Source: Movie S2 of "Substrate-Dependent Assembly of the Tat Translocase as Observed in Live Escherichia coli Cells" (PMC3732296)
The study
The authors follow where the subunits of the twin-arginine translocation (Tat) machinery, which carries folded proteins across the bacterial plasma membrane, are found in live Escherichia coli. They express fluorescently tagged TatA, TatB or TatC in addition to the normal chromosomal TatABC proteins, and view the cells by fluorescence microscopy.

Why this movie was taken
It is the live counterpart of still images of E. coli BL21(DE3) cells, wild type for tatABC, that make two tagged proteins at once: TatA-GFP (from a plasmid induced with IPTG) and TatB-mCherry (from a plasmid induced with arabinose). GFP reports TatA and mCherry reports TatB. There is one panel: the GFP and mCherry recordings, taken simultaneously, are shown as constantly alternating pictures, so successive pictures may switch channel. The frames seen are greyscale and carry no channel labels, clock or scale bar; frame interval, duration and pixel size are not stated, nor is the microscope for this movie.

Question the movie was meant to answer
Where are the TatA and TatB signals in living cells over time, and how do the two channels compare?

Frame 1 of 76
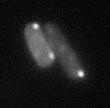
These two *Escherichia coli* cells carry a machine that exports folded proteins across the plasma membrane. From other work, TatB and TatC form the receptor that binds the twin-arginine signal peptide, and TatA then gathers there, using the proton motive force, to let the cargo through. Both cells keep their chromosomal TatABC and also make plasmid-borne TatA-GFP and TatB-mCherry, so the movie asks whether the two subunits occupy the same places and whether those places move.

At the start, the tagged subunit is split between a dispersed pool and a few compact clusters. One cell holds a cluster at one pole and a second, slightly elongated one at its flank near the other pole; its neighbour holds a single intense cluster at one pole. The dispersed signal fills the cell bodies without a clear membrane rim, which could be membrane protein seen above and below focus, or tagged protein or freed fluorophore in the cytoplasm. It is stronger in the two-cluster cell, probably reflecting uneven plasmid expression.

The clusters could be Tat assemblies, or polar deposits of overproduced fusion protein; one frame cannot separate these. Nor does it say which subunit is shown, because the channel is unlabelled.

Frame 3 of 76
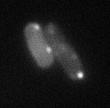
The Tat-subunit clusters can move within a cell that stays in place. In the cell with two clusters, the flank cluster has shifted roughly a seventh of the cell length along the side toward midcell, while the cell outline barely changed. The cluster stays at the cell edge, as expected for something held at the membrane, though one step cannot separate diffusion from directed movement. The polar cluster of the same cell dims and shifts slightly, perhaps by leaving focus, since the dispersed pool holds its brightness. The neighbour's polar cluster stays put.

The other tagged subunit, probably what the alternating channel reports, is distributed differently. It is intense at the neighbour's same pole, with a faint second spot on that cell's flank, but is weak and without matching clusters in the two-cluster cell. So clusters of one subunit apparently form without comparable enrichment of the other, at least here. The shared pole suggests co-accumulation, although bleed-through from the brighter channel could contribute.

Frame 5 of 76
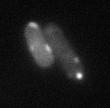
The clustered subunit is repositioning along the edge of the two-cluster cell, most clearly at the pole, where a compact spot on the shoulder has become a broader patch over the tip. This fits a cluster that slides around the curved membrane, or is smeared by moving during the exposure, though several small clusters coming into focus together would look similar. Its recovery supports the earlier reading that its dimming was a focus or position change rather than loss of protein. The flank cluster has barely moved but is stretched along the cell side, and a faint new spot appears on the opposite flank, either newly gathered protein or a cluster coming into focus.

In the neighbour, the polar cluster remains fixed, perhaps a large, anchored deposit. A flank spot, barely detectable before, is now clear close to where the other subunit also has one. This suggests that TatA and TatB can share mobile sites as well as the pole, although bleed-through is not excluded.

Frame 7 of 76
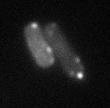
The clustered subunit in the two-cluster cell has gathered back into a compact spot at the pole, after appearing as a broad patch over the tip. This return favours one cluster moving around the polar cap, blurred during the earlier exposure, over a lasting spread of protein into the membrane, although small clusters converging would look alike. The flank cluster is rounder but has barely moved. The spot on the opposite flank is gone, so it was probably a small mobile cluster that left focus or dispersed.

The neighbour's large polar cluster still holds its place, and its flank spot persists at about the same site, where the other subunit is also enriched. That other subunit still lacks matching clusters in the two-cluster cell, which argues against strong bleed-through into its channel; the reverse direction remains possible. A faint spot at the other shoulder of the neighbour's same pole has become clearer.

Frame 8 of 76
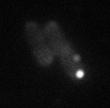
The tagged subunits have not been reorganised here; the recording has almost certainly switched to the other subunit, since the first subunit's dispersed pool and both its clusters could hardly vanish together from one cell. This second subunit is again concentrated in the neighbour, with an intense polar cluster and a distinct, weaker flank spot. Both sit slightly off the first subunit's spots, but by about the same shift as the cell outlines, so the offset is probably channel misalignment and the two subunits share these sites within the optical resolution.

The two-cluster cell has a dispersed signal similar to its neighbour's but no matching clusters. If that haze is tagged protein rather than autofluorescence, the second subunit is present there without gathering detectably at the first subunit's clusters. The faint spot at the other shoulder of the neighbour's pole also lacks a clear counterpart. Sharing therefore appears site-specific, and whether shared sites are working translocases or mixed deposits of overproduced fusions remains open.

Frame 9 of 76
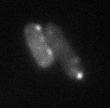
The first subunit's clusters in the two-cluster cell outlast the intervening picture, but both have moved. The polar spot has slid about a tenth of the cell length around the cap, from near the tip to the shoulder facing the neighbour, and the flank spot has edged slightly toward the opposite pole. This supports a channel switch in the last picture, with membrane-held assemblies diffusing meanwhile, rather than any dissolving and rebuilding. A much fainter patch lies between them on the same edge. It could be a small mobile assembly passing through focus, but it is too weak to count as a new cluster.

In the neighbour, the large polar cluster persists in both channels, whereas the flank spot has become faint and diffuse here, about two-thirds of its earlier strength relative to the polar cluster. Focus, motion or partial dispersal could each do this. It looked compact in the second subunit's last picture, but that belongs to an earlier moment, and each picture appears scaled to its own brightest spot, so the comparison does not show unequal amounts of the two subunits.

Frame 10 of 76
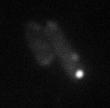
The second subunit has kept its own distribution, so the loss of the two-cluster cell's signal again reflects the channel alternation, not disassembly. The neighbour still carries this subunit in an intense polar cluster, probably held in place, and in a flank spot. The flank spot has weakened by about a third relative to the polar cluster since this subunit's last picture, much as the first subunit's did, which fits one shared site leaving focus or loosening; bleed-through could contribute.

After allowing for the channel offset, the polar clusters of both subunits coincide. The flank signals remain close but match less exactly, as expected while the first subunit's spot is too diffuse to place well.

In the two-cluster cell, the second subunit again fails to gather at the first subunit's bright sites. Its weak haze is stronger toward the pole without a first-subunit cluster, by roughly a quarter over midcell, but not toward the clustered pole. Curved membrane in view should favour both ends, so a slight one-sided enrichment is possible, though the signal is faint. The repeat strengthens the case that the first subunit can cluster without detectable co-enrichment of its tagged partner; untagged chromosomal Tat proteins could still be present.

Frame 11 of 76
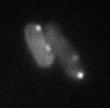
The first subunit again shows both its clusters in the two-cluster cell, and the flank one has moved. It has slid roughly a tenth of the cell length back along the edge facing the neighbour, toward midcell, reversing its small shift toward the cluster-free pole in this subunit's last picture. Back-and-forth steps along the membrane fit diffusion of a large assembly better than directed transport. The polar-shoulder cluster has kept its place since that picture, so it may be held more tightly for now. The faint patch between them is barely distinguishable from the pool, so it gives little support for a third assembly.

In the neighbour, the polar cluster stays put, and the flank spot is somewhat stronger than in this subunit's last picture and lies close to where the second subunit has just shown one. Its earlier diffuse look was therefore probably temporary, from focus or motion. Bleed-through could still contribute, but a shared, fairly stable site fits well. Whether it exports protein cannot be told from position alone.

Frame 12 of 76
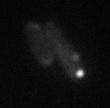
The second subunit shows a weak bias toward one pole of the two-cluster cell. In this picture, almost certainly the alternate channel, the haze at the pole without a first-subunit cluster is about a third above midcell, as before, while the clustered pole is only about level with midcell. One faint patch reaches the polar shoulder where the first subunit clusters, so slight co-enrichment is possible there, but the bright flank site has no counterpart. An excess at the cluster-free pole cannot be bleed-through of the first subunit's spots. More membrane in view at a curved end could add to it, though that alone should favour both poles unless the cell is tilted.

In the neighbour, the polar cluster remains intense and fixed. Its flank spot is as weak as in this subunit's last picture and still close to the first subunit's spot, so the shared site persists. Its weakness is probably a matter of focus or slight motion, since position and brightness alone cannot show loss of protein.

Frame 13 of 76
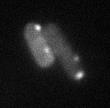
The first subunit still holds both clusters in the two-cluster cell, so they have again outlasted a picture of the other subunit. The polar-shoulder cluster is compact and bright. The flank cluster is weaker and sits slightly inside the cell outline, as a membrane-bound assembly would if it lay partly on the upper or lower cell surface. Its position alone therefore does not imply release into the cytoplasm. No separate patch stands out between the two clusters, which weakens the case for a third assembly there.

In the neighbour, the flank spot is compact and matches the second subunit's site once the channel offset is allowed for, so that site remains shared. The polar cluster stays put, but in this channel it is drawn out across the pole, whereas the second subunit's is round. The first subunit may extend beyond the shared deposit along the polar membrane, or a smaller unresolved cluster may lie beside it; slight blur cannot be excluded.

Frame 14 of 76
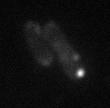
The second subunit keeps a weak polar bias in the two-cluster cell, now seen in a third picture of what is almost certainly its channel. The haze is brightest at the pole where the first subunit has no cluster, so this enrichment does not depend on the first subunit's clusters and is hard to explain as bleed-through from them. Extra curved membrane in view at the poles could still produce it. A faint, elongated patch recurs near the polar shoulder, but once the channel offset is allowed for it extends toward midcell from the first subunit's compact cluster, so co-enrichment there is only tentative. The flank cluster again has no counterpart.

In the neighbour, the second subunit's flank spot is compact again, which supports focus or slight motion as the cause of its earlier softening. Its polar cluster stays round and fixed, so the first subunit's drawn-out shape there may be a real difference in extent, though brief blur remains possible.

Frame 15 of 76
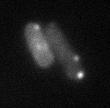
The first subunit's flank cluster in the two-cluster cell is no longer a compact spot, and the polar-shoulder cluster has dimmed by roughly 40% while staying in place and the dispersed pool holding its brightness. A broad, weak brightening now lies around midcell, reaching from the cell's middle toward the side facing the neighbour. Since the flank cluster already lay inside the outline in this subunit's last picture, it has probably moved along the membrane onto the upper or lower surface and out of focus. Partial dispersal would look similar. The polar cluster's dimming could likewise be a move away from the focal plane, or loss of some protein to the pool.

This subunit's dispersed pool shows no polar bias, unlike the second subunit's haze. If both pools are membrane-bound, extra polar membrane alone does not explain that difference; a cytoplasmic pool of the first would.

In the neighbour, both shared sites persist. The polar cluster is round again, so its earlier drawn-out shape was probably brief blur or a passing small cluster, not a lasting difference in extent.

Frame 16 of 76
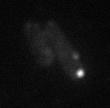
The second subunit's weak pool in the two-cluster cell no longer shows a clear polar bias, in what is almost certainly another picture of its channel. The haze is patchy, and its brightest area is a diffuse patch between midcell and the pole lacking a first-subunit cluster. My earlier polar-enrichment reading now looks less secure: this pool may be small assemblies drifting through focus, or simply signal near the noise.

That patch does not match the first subunit's broad midcell brightening, even allowing for the channel offset, so the second subunit gives no sign of having moved there with it. Only a trace lies near the first subunit's polar-shoulder cluster, too faint to call co-enrichment.

In the neighbour, the second subunit's intense, round polar cluster stays fixed and its flank spot, though a little soft, remains beside the first subunit's. Both shared sites therefore persist, behaving more like long-lived assemblies or deposits than brief encounters between the two subunits.

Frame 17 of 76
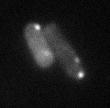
The first subunit has a recognisable flank cluster again in the two-cluster cell, so its loss in this subunit's last picture was probably motion or defocus rather than lasting dispersal. It is now a weak, soft patch inside the outline, between midcell and the pole without a cluster, with a fainter lobe beside it. That fits an assembly roaming the upper or lower membrane, although partial dispersal and regathering would look similar. The polar-shoulder cluster has kept its place and is bright again, so its recent dimming was also temporary, most simply a change of focus. The two clusters therefore differ in mobility or confinement.

The second subunit's diffuse patch in its last picture lies close to this returning cluster once the channel offset is allowed for. If that picture was taken together with the first subunit's earlier one, the patch was there while the cluster still lay at midcell, so the two need not be related; weak co-enrichment is possible, but near the noise.

In the neighbour, both shared sites persist.

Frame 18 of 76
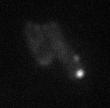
The second subunit's weak haze in the two-cluster cell is again brightest at the tip of the pole without a first-subunit cluster, in what is almost certainly its own channel. The diffuse patch it showed between midcell and that pole in its last picture is gone, and nothing marks the site where the first subunit's flank cluster has just reappeared. My suggestion of weak co-enrichment there therefore loses support. The polar bias, which I had called less secure, has recurred often enough to suggest a real but faint and fluctuating excess, from small assemblies drifting through focus or extra curved membrane in view. A trace near the polar-shoulder cluster is too weak to separate from bleed-through.

In the neighbour, the second subunit keeps its round polar cluster and weaker flank spot, both matching the first subunit's sites after the channel offset, so the sharing remains stable.

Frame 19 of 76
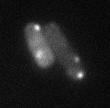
The first subunit's mobile cluster in the two-cluster cell has regained brightness and now lies near the flank facing away from the neighbour, toward the pole without a cluster. In this subunit's recent pictures it went from the flank facing the neighbour to a blurred midcell patch, then to a soft patch inside the outline, and now to the far side. That sequence best fits one assembly diffusing around the cell's girth over the upper or lower membrane, and its recovery weakens the partial-dispersal alternative. A separate cluster arriving at the far flank while the old one left focus is still possible, as a faint spot appeared on that side early on.

The polar-shoulder cluster has not moved, so mobility differs between clusters in the same cell, perhaps through size or anchoring. The second subunit's last picture shows no spot at the mobile cluster's new site.

Both shared sites in the neighbour persist, displaced between channels by the same small offset.

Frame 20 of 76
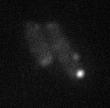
The second subunit, in what is almost certainly its own picture, gathers a little more clearly at the two-cluster cell's pole that lacks a first-subunit cluster. A soft patch covers that tip and reaches a short way up the side facing the neighbour, which looks more like loosely concentrated membrane protein or several small, blurred assemblies than one compact cluster. The first subunit's mobile cluster, just seen near the opposite flank, again has no counterpart, so the two subunits are enriched at different places in this cell and bleed-through cannot explain the polar patch. Only a trace lies at the polar shoulder.

The neighbour also shows a faint brightening at its cluster-free pole, so weak polar enrichment may be general, though extra curved membrane in view remains possible.

Its bright polar cluster stays fixed. The flank spot lies very slightly farther toward midcell than the polar cluster's channel offset predicts, but by no more than the usual scatter in placing so weak a spot, so the two subunits still share that site within error.

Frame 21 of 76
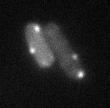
The first subunit's mobile cluster in the two-cluster cell now sits right at the edge of the flank facing away from the neighbour, compact and almost as bright as the polar-shoulder cluster. An assembly that blurs inside the outline and sharpens at the edge is what movement around the membrane through the focal plane would produce. Its regained brightness further weakens the partial-dispersal alternative, though the gaps between pictures still allow a different cluster to have arrived. The polar-shoulder cluster remains in place.

The first subunit also shows a faint brightening at the pole without a cluster, near the second subunit's soft patch. My statement that the two are enriched at different places in this cell was therefore too broad: weak sharing at that tip is possible, as is extra curved membrane in view. The mobile cluster still lacked a second-subunit counterpart in the preceding picture.

The neighbour's shared sites persist, but the flank spot has itself moved, about a twentieth of the cell length toward midcell since this subunit's last picture, while the polar cluster barely shifted. That site too is a mobile assembly, which explains why it no longer lines up exactly with the second subunit's preceding picture.

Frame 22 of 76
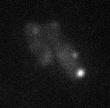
The second subunit still does not gather at the first subunit's mobile cluster: in what is almost certainly its own picture, the far flank of the two-cluster cell is blank where that cluster was nearly as bright as the polar one. As bleed-through should mark both bright clusters, the soft spot now showing near the polar shoulder is probably not bleed-through alone. After the channel offset, however, it lies inward and toward midcell from the first subunit's cluster, so it could be weak co-enrichment or a separate small assembly.

At the opposite pole, the second subunit's patch is set back from the tip, toward the side facing the neighbour. It overlaps poorly with the first subunit's faint tip brightening, which weakens the case for sharing there, though both signals are faint.

In the neighbour, both shared sites persist. The second subunit's flank spot has now also shifted slightly toward midcell and fits the first subunit's new position once the polar pair's channel offset is allowed for, so the two subunits appear to have moved together, although bleed-through could contribute.

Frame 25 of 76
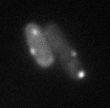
The first subunit's mobile cluster moves back and forth along the membrane of the two-cluster cell. It first slid nearly a tenth of a cell length along the far flank to about midcell, compact and brighter than the polar cluster, then reappeared about a tenth closer to the cluster-free pole, dimmer and drawn out along the edge. Motion during exposure or partial defocus would explain that change. Reversal without leaving the edge fits lengthwise diffusion over the membrane better than directed transport, whereas the earlier travel was around the girth.

The polar-shoulder cluster also moved, nearly a tenth of a cell length inward from the tip, so calling it fixed was too strong; it still stays within the polar region.

The second subunit, in its intervening picture, formed only faint patches near both poles and midcell, none at the mobile cluster, so that cluster still travels without detectable tagged partner.

In the neighbour, the polar site stays fixed while the flank spot moves farther toward midcell in both channels. This hints that the subunits move together there, though bleed-through could mimic it.

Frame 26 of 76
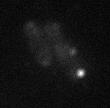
The second subunit, in what is almost certainly its own picture, stays loosely spread in the two-cluster cell, with faint excess at both poles and none at the first subunit's mobile cluster. That cluster has now appeared at several sites without a detectable tagged partner, so it probably moves as an assembly rich in one subunit, although untagged chromosomal Tat proteins could be part of it.

Near the polar-shoulder cluster, the second subunit's haze is strongest toward the tip, with only a weak extension to the cluster itself. This favours general polar enrichment over recruitment to that cluster. The neighbour's cluster-free pole is also slightly brighter, consistent with loosely gathered protein or more curved membrane in view at cell ends.

In the neighbour, both shared sites persist. The second subunit's flank spot has moved on toward midcell and matches the first subunit's within small positional error. Over this subunit's last few pictures it has travelled about a tenth of the cell length away from the fixed polar cluster, as the first subunit's spot has, so the two probably travel as one assembly there unless bleed-through makes one channel mimic the other.

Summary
The Tat system exports folded proteins; from other work, TatB and TatC bind the signal peptide and TatA assembles with them for transport. Here two *E. coli* cells carry tagged TatA and TatB in pools and clusters. Frames 1–26 of 76 are described closely, the rest more briefly; real times are unknown.

In the two-cluster cell, one subunit, probably TatA because its pool and roaming clusters resemble those of TatA-GFP alone in the paper's Movie S1, fills the cell and forms two clusters. One stays in the polar region through frame 26, shifting around the cap (7–9) and inward (21–25). The other wanders along the flank facing the neighbour (1–13), blurs near midcell (15–17), reappears toward the far flank (19) and moves back and forth along that edge (21–25), as one assembly diffusing around the membrane would. The second subunit remains a weak haze, usually strongest at the pole without a first-subunit cluster (10–20).

In the neighbour, both signals share a fixed polar cluster. A weaker shared flank spot becomes clear by frames 5–8 and moves toward midcell by 25–26.

Later, the two first-subunit clusters meet at one pole (35–41), appear as one bright spot (43–49) and are gone as compact spots by 53; compact spots reappear briefly (69–75). In the neighbour, the first subunit's polar cluster fades (39–49) while the second's remains; the shared flank spot returns poleward, and from 51 both signals again share one polar spot. Transport itself is not reported.

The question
The movie answers partly. Both subunits can occupy the same sites: in the neighbour, polar clusters and flank spots coincide after one small channel offset (frames 19–20, 25–26). They can also differ: the roaming cluster never has a second-subunit counterpart (19–26), and the polar-shoulder cluster has at most a weak one. A bright cluster with no trace in the other channel argues against strong bleed-through from the first channel into the second. In reverse, the second channel's signal roughly halves by frame 26, apparently by bleaching, while the first channel's polar spot in the neighbour holds steady, so that spot is not mainly bleed-through. Each picture appears scaled to its own brightest spot, so amounts of the two subunits cannot be compared. Channel identity is inferred and there are only two cells. Whether the clusters are working translocases remains unanswered; chromosomal TatA-YFP forms mobile spots when substrate is overproduced but a dispersed halo at rest (PMC5601993), whereas these fusions are overproduced.

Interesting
1. One cell has a polar cluster and a roaming one of the same subunit (frames 9–25), which later meet. Size, anchoring or polar membrane composition could set mobility. I am fairly confident of the difference, less that one cluster made the whole journey or that the two fused rather than overlapped. Faster three-dimensional tracking would test this; altering polar cardiolipin would test the membrane idea.

2. The neighbour's shared flank spot moves about a tenth of a cell length toward midcell between frames 14 and 26, then poleward (35–50), in both channels, while the polar cluster stays put through 26. The subunits could travel as one complex or mixed deposit. I am confident of the movement and fairly confident that both move together. Single-label bleed-through controls would test it.

3. The two cells differ: bright second-subunit clusters occur only in the neighbour, while the first subunit's pool is stronger in the other cell. Subunit ratio may decide whether mixed clusters form, though two cells make this speculative. Titrating each inducer, measuring fusion levels and comparing with chromosomal tags would test it.

